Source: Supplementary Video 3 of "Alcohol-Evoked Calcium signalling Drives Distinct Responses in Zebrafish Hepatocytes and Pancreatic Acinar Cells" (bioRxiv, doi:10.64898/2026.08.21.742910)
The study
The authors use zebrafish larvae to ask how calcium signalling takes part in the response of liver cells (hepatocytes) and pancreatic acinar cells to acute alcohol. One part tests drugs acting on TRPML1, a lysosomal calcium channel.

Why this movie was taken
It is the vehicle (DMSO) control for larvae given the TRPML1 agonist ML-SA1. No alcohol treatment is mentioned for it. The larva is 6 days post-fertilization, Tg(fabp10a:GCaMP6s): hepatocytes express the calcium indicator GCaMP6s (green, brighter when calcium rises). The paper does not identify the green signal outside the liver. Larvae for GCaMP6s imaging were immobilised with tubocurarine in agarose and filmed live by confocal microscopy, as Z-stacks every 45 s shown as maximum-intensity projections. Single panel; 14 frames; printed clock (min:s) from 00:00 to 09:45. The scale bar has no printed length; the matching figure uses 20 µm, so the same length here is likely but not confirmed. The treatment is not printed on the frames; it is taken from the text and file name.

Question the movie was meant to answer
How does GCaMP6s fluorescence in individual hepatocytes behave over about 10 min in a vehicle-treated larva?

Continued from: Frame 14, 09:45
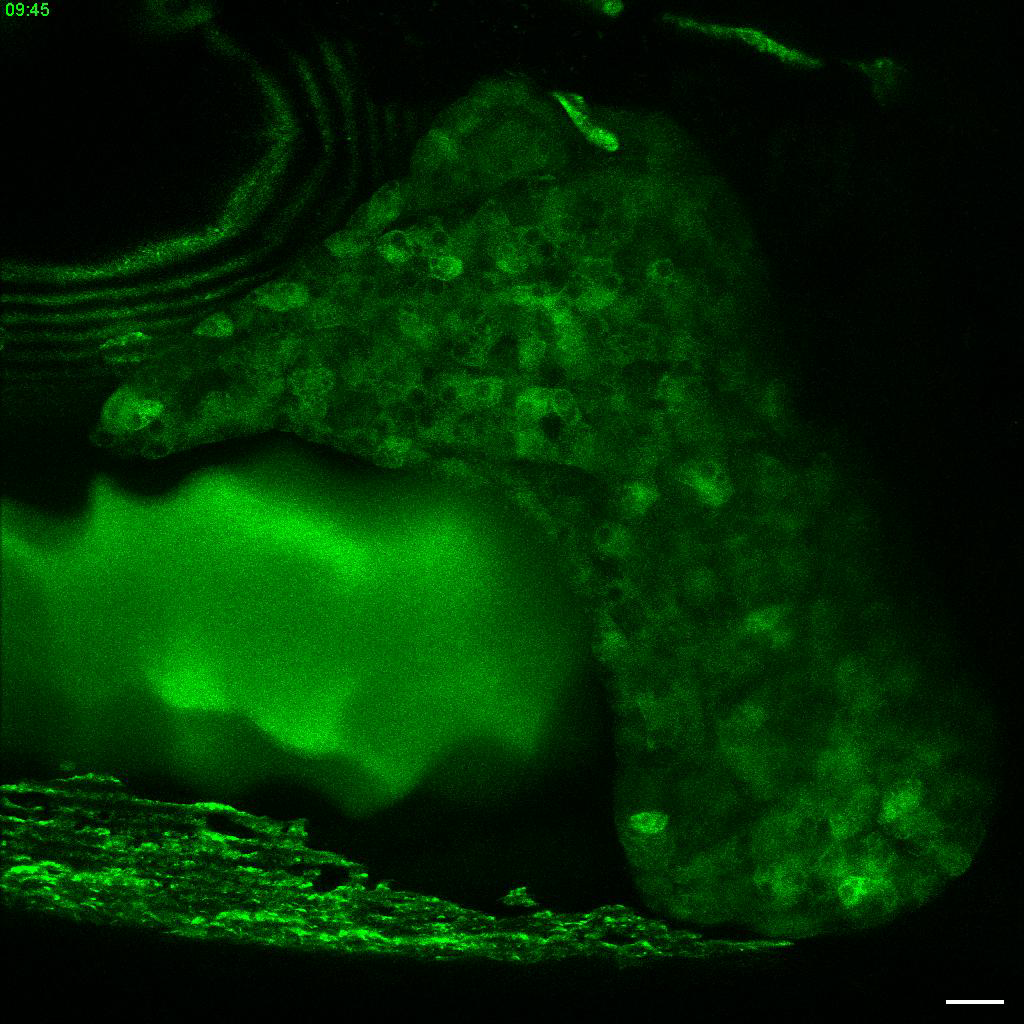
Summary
Hepatocytes keep cytosolic calcium low by balancing leak and release from the ER, lysosomes and outside the cell against pumps. In other work, hormones trigger spikes through IP3, and gap junctions are thought to help coordinate them across the liver (PMC6180170). In this DMSO-treated larva most hepatocytes hold a stable mosaic between 00:00 and 09:45: a few scattered cells, including one near the far tip and one on the gut-facing margin, stay brighter than their dim neighbours throughout. Their persistence suggests stable differences in indicator expression or resting calcium, which brightness alone cannot separate.

Against this quiet background, about five dim cells each rise briefly by roughly 20 to 35%: one mid-liver at 02:15 (still slightly high at 03:00), one near the outer surface at 03:00, two distant cells together at 06:45, and one near the gut-facing side at 07:30. A weaker candidate appears beside the swim bladder at 05:15. Neighbours do not follow. The whole liver dims by about 17%, mostly in the first two minutes and most beside the swim bladder, so bleaching and drift are likelier than falling calcium. Changes in the tip cell from 08:15 to 09:45 come with changed outlines and are probably depth.

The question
The movie largely answers this. Most individual hepatocytes keep steady GCaMP6s fluorescence, apart from the shared dimming, for almost 10 minutes in vehicle, and a few show isolated, brief rises at 02:15, 03:00, 06:45 and 07:30, with no wave. These are more convincing than drift because whole cells brighten while adjacent tissue stays flat, and, in all but the last case in the same way, their internal outlines mostly stay in place. The baseline is therefore low activity, not none. In the paper's ML-SA1 movie, brightening and fading cells are plainly more frequent: the same test finds about 44 brief rises of at least 20%, against five here.

Sampling every 45 s could miss spikes, and without a reference dye small changes cannot be excluded. One larva per condition cannot establish the effect of TRPML1 activation, and the movie cannot tell which store feeds the spontaneous rises.

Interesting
First, resting hepatocytes spike singly while neighbours stay quiet (high confidence for the events, low for the cause). Weak basal IP3 signalling or local lysosomal release could set them off, with poor coupling at this age or a rise too small to spread. Imaging every second or two, with IP3-receptor or TRPML1 block, would separate these.

Second, the persistently bright hepatocytes stay bright and are not the cells that flash. They could be stressed cells with raised calcium, or simply express more indicator; I am confident of the persistence, not the cause. A fabp10a-driven red protein used as a ratio, followed by ionomycin and calcium chelation, would tell.

Third, many hepatocytes contain round, indicator-free spaces despite no stated alcohol exposure, clustered mid-lobe and at the gut-facing bend. They are probably lipid droplets, which healthy cells also hold (PMC11625896), with some nuclei or large lysosomes (moderate confidence). Lipid, nuclear and lysosomal dyes in live larvae would distinguish them.

Fourth, the outline of the probable gut contents changes only slowly and slightly, although fed 7-day larvae show peristalsis in the intestinal bulb within 10 minutes (PMC6357389). Tubocurarine might block nicotinic signalling in enteric neurons as well as skeletal muscle, or the gut may be resting (low confidence). Faster imaging with and without tubocurarine would test this.

